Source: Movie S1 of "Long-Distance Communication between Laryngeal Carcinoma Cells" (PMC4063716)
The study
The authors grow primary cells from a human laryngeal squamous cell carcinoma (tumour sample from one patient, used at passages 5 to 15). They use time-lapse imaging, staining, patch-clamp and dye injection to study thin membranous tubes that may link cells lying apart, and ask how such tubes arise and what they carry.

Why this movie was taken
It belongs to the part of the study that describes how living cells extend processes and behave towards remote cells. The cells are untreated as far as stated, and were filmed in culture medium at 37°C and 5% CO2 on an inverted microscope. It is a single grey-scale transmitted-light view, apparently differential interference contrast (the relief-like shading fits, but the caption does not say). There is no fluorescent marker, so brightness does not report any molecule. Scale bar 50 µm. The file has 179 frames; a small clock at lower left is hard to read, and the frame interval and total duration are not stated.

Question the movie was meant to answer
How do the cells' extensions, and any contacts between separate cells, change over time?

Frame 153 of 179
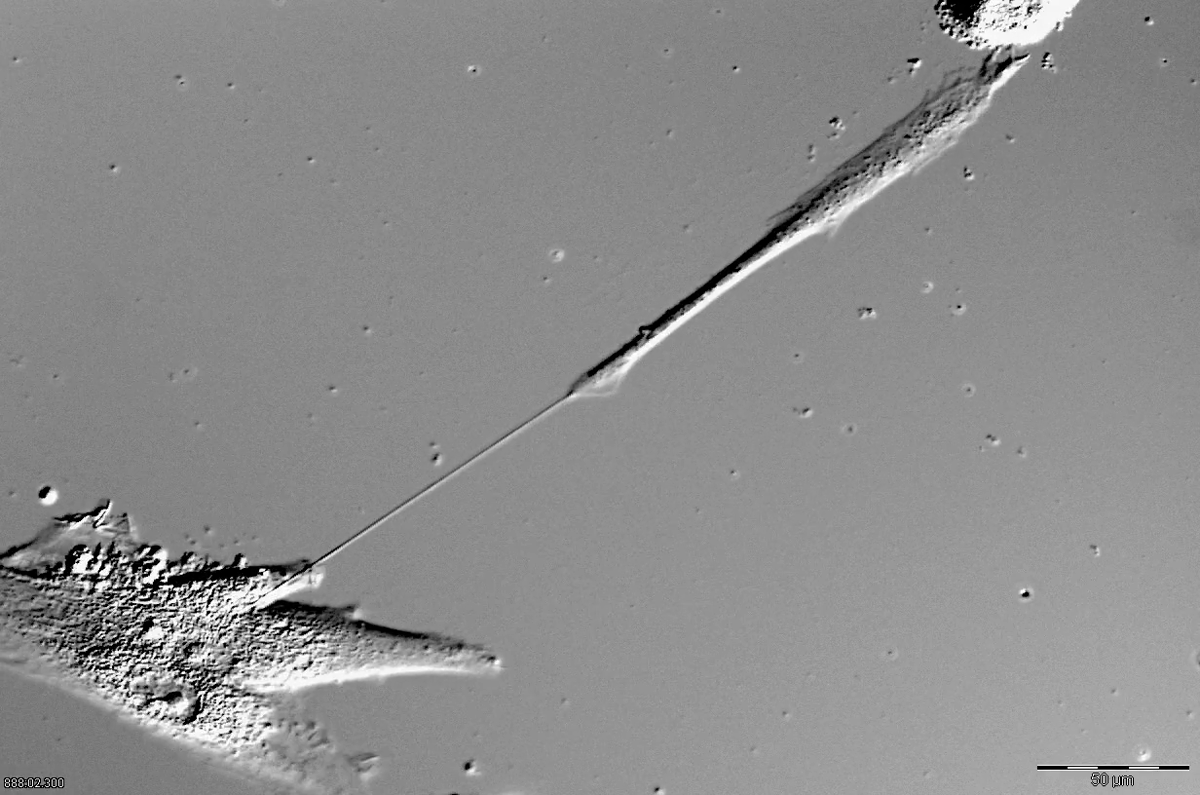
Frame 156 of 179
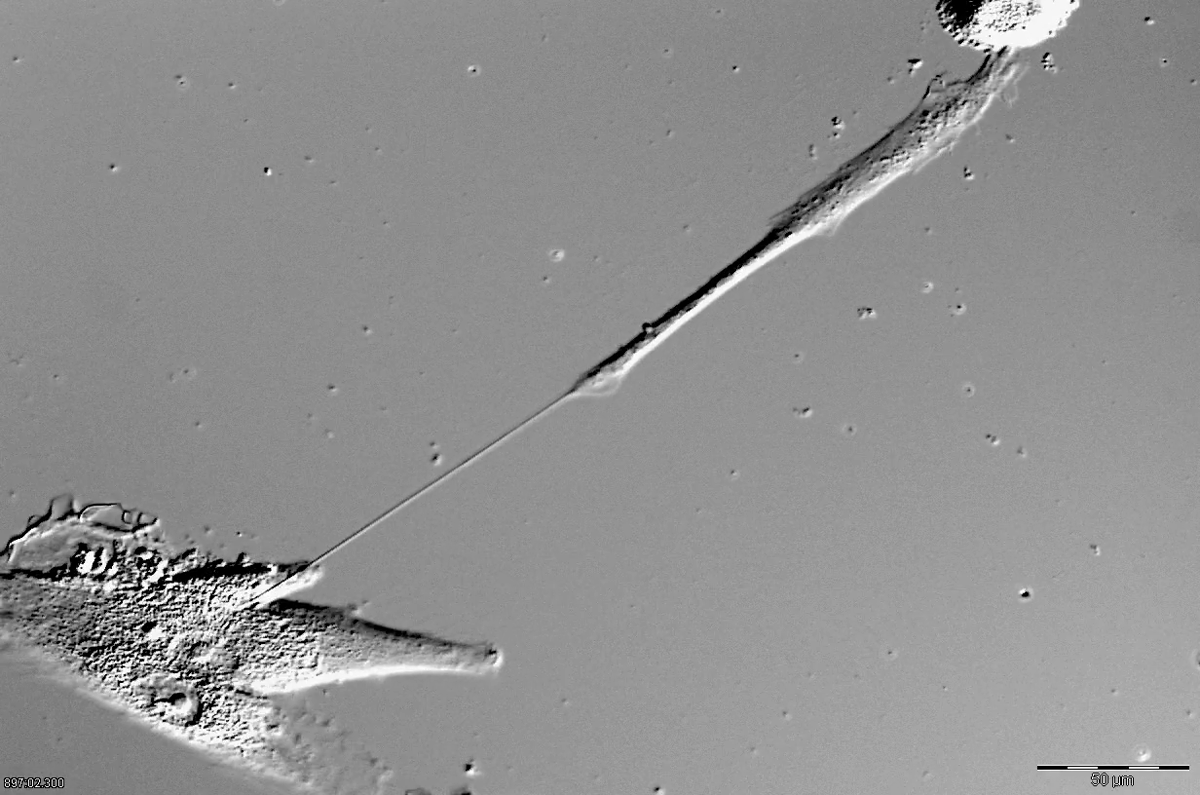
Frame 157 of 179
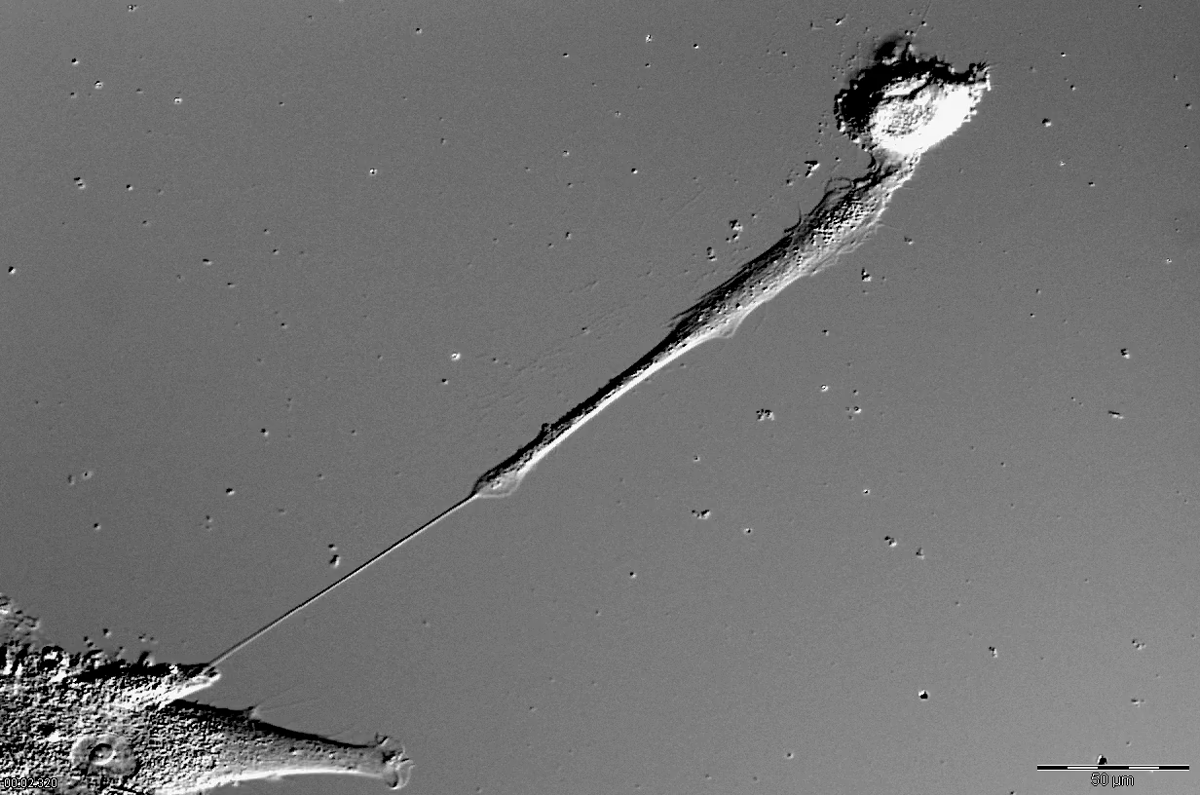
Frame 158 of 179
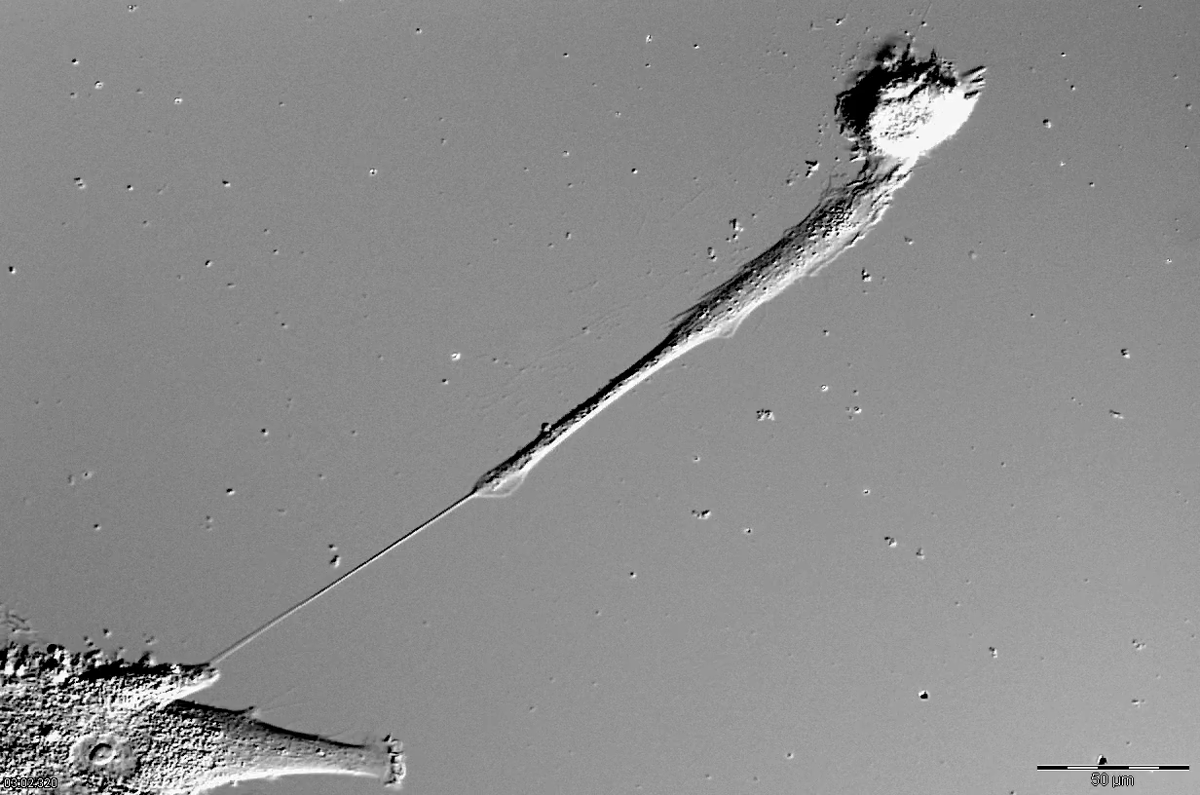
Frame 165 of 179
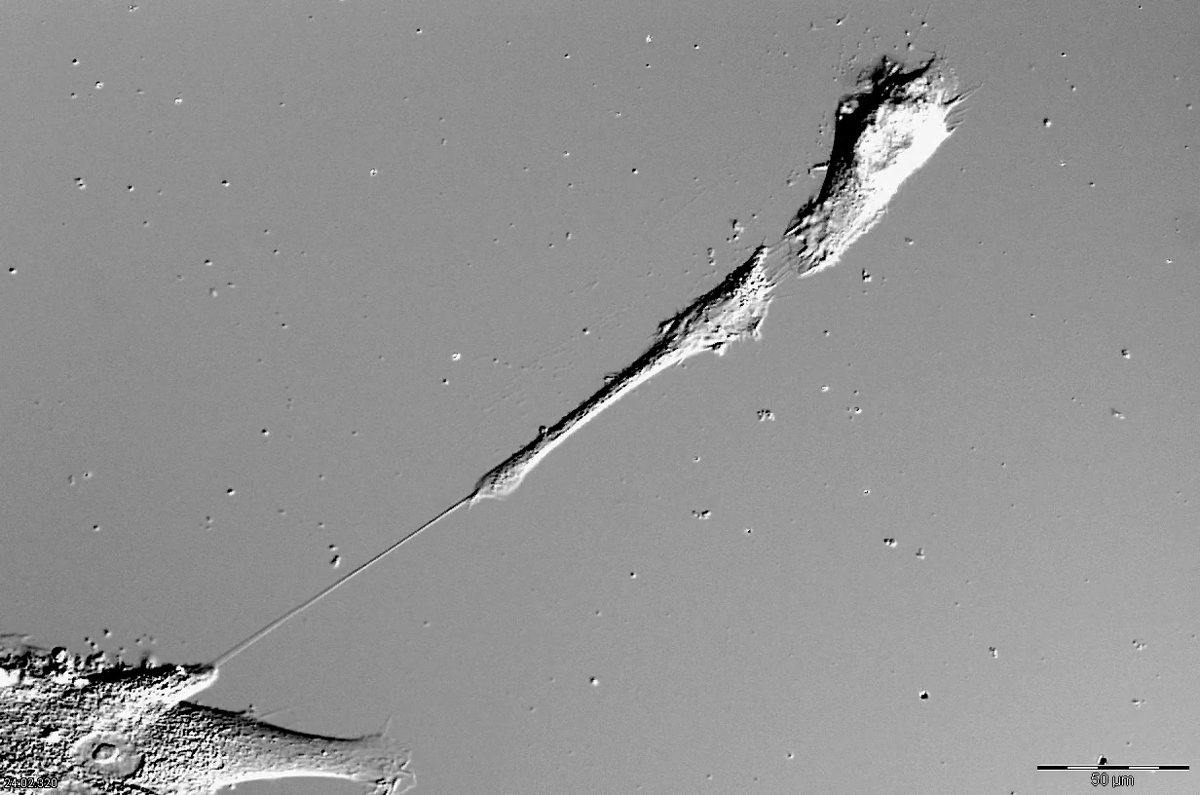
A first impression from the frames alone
The pair parts about 40 µm back along the arm, not at the original contact site. Seen: the first contact lies at the remote cell's compact margin. During the next frames a smooth sheet continuous with the remote cell covers the region the arm's tip had occupied, and the gap opens well back along the former arm. The notes read this as the remote cell spreading over or displacing the arm. Inference: the same geometry would arise if the distal part of the arm adhered strongly, partly fused or was torn off and kept by the remote cell, which would transfer cytoplasm by breakage rather than through a tube. Remote-cell spreading, overlap and capture of arm material look alike in unlabelled relief contrast.

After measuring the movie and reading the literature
Two cells part where their border had moved
In the one pair filmed, a thin sheet joined to a rounded tumour cell came to cover the ground held by a neighbour's long arm, and the two cells parted at that moved border, about 40-50 µm from where they first touched; whether any arm material stayed behind cannot be seen without labels.

The first reader saw an arm and a remote cell part well back along the former arm and asked whether the remote cell had kept the arm's tip. The geometry is real, in one pair and one event. The question of kept material cannot be settled here: it needs two labels, and this film has none.

The clock gives 3 min per frame, and the file is two recordings joined at 156/157 with an unknown gap and a shift of about 102 px in each axis. First contact is near frame 147, a fine process at the compact margin of the rounded remote cell. The pair parts at frame 165, 45-55 µm from that point or 37 µm from the neck in 157. Drift is at most 0.2 px per frame.

Between these times the border moves. On strips straightened along the arm, a smooth sheet replaces granular arm and the border travels about 93 px from 158 to 164, roughly 1.7 µm/min (read by eye). The gap opens within a few µm of the last border position, and the arm end then moves away. In 162-163 the sheet has its own ruffling flank. No loose arm fragment is seen, and when the remote lobe draws back fibres are exposed.

Relief contrast gives partial help. In 2 of 7 frames (162, 163) the border is a bright line, which by the debris axis means thickness falls from arm to sheet. An automatic version of the test agreed clearly only in 162 and gave the opposite sign in 163 and 164. In 158-161 the smooth zone grows inside an almost unchanged lower arm outline, without a sharp line, and the arm moves little before 161. The remote lobe also turns granular at parting.

I therefore favour remote-cell spreading with arm withdrawal at 65%, a sheet riding over the arm tip at 20%, and kept arm material at 10%. The cause of either movement is untested.

The paper says of this movie that the rear lamellipodium reached the remote cell and later retracted, leaving TT5 fibres; Figs 1-5 show finished tubes and fibre arrays, not this sequence. Retraction and abrupt separation after contact are established behaviour in colliding cells, and transfer from retracting projections has a labelled precedent of another form. The three other movies opened show no parting. What is left as new is the place of parting in one pair.

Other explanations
1) The sheet rides over an arm tip that stays underneath and is then pulled out: about 20%. For: arm granules vanish distally while the proximal limit of their cluster hardly moves in 157-160; outline unchanged; dark response at the border in 163-164. Against: bright line in 162-163; no arm structure seen through the sheet. (An arm lying over a thin sheet belongs to the leading reading.) 2) Distal arm torn off or fused and kept by the remote cell: about 10%. For: smooth zone within the arm outline in 158-161 with no sharp border; remote lobe becomes granular from 165 (texture at 160-180 px about 150-200 in 164, 280-360 in 165). Against: distinct border in 162-163 before parting, break at that border, no loose fragment; a contracting or ruffling lobe also becomes granular. 3) Transfer of membrane only along the fibres: about 4%; cannot be tested in unlabelled relief contrast. 4) Splice or drift artefact: under 1%; the splice precedes the sequence and drift is at most 0.2 px per frame.

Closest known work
Nearest: PMC4063716 (opened), the same movie, which reports retraction and TT5 fibres; left over is the moved border and parting site, in one event. PMC4761371 (opened in passages; review of contact inhibition of locomotion): contact, overlapping lamellae, tension, abrupt separation, sudden lamella retraction; differs in being collision of migrating cells, not a long rear arm meeting a rounded cell. PMC4058079 (opened in passages): migrating cancer cells retract protrusions on mutual contact, and often crawl beneath stromal neighbours; no border shift in the passages read. PMC6837525 (opened in passages): cytoplasm passed from retracting projections of filopodium size, the nearest precedent for the transfer reading; labelled cells and a different mechanism. PMC7956485 (abstract only): trogocytosis, contact-dependent transfer of membrane fragments; not shown here.

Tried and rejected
Automatic border polarity with arm positions as null: border contrast exceeds the null in 158-160, but its sign agrees clearly only in 162 and is opposite in 163-164; windows were placed by eye on an oblique border, so it neither confirms nor refutes. Granule counts (74-107 per frame) picked up texture in both cells and could not tell pushing back from covering. The silhouette mask was confounded by debris, so only the lower flank was used. Frame-to-frame matching near the border had low NCC (0.2-0.5) and was not used there. Automatic gap length failed because of fibres. Five searches on nanotubes, overlap, trogocytosis, fragment uptake and retraction fibres gave no direct match.

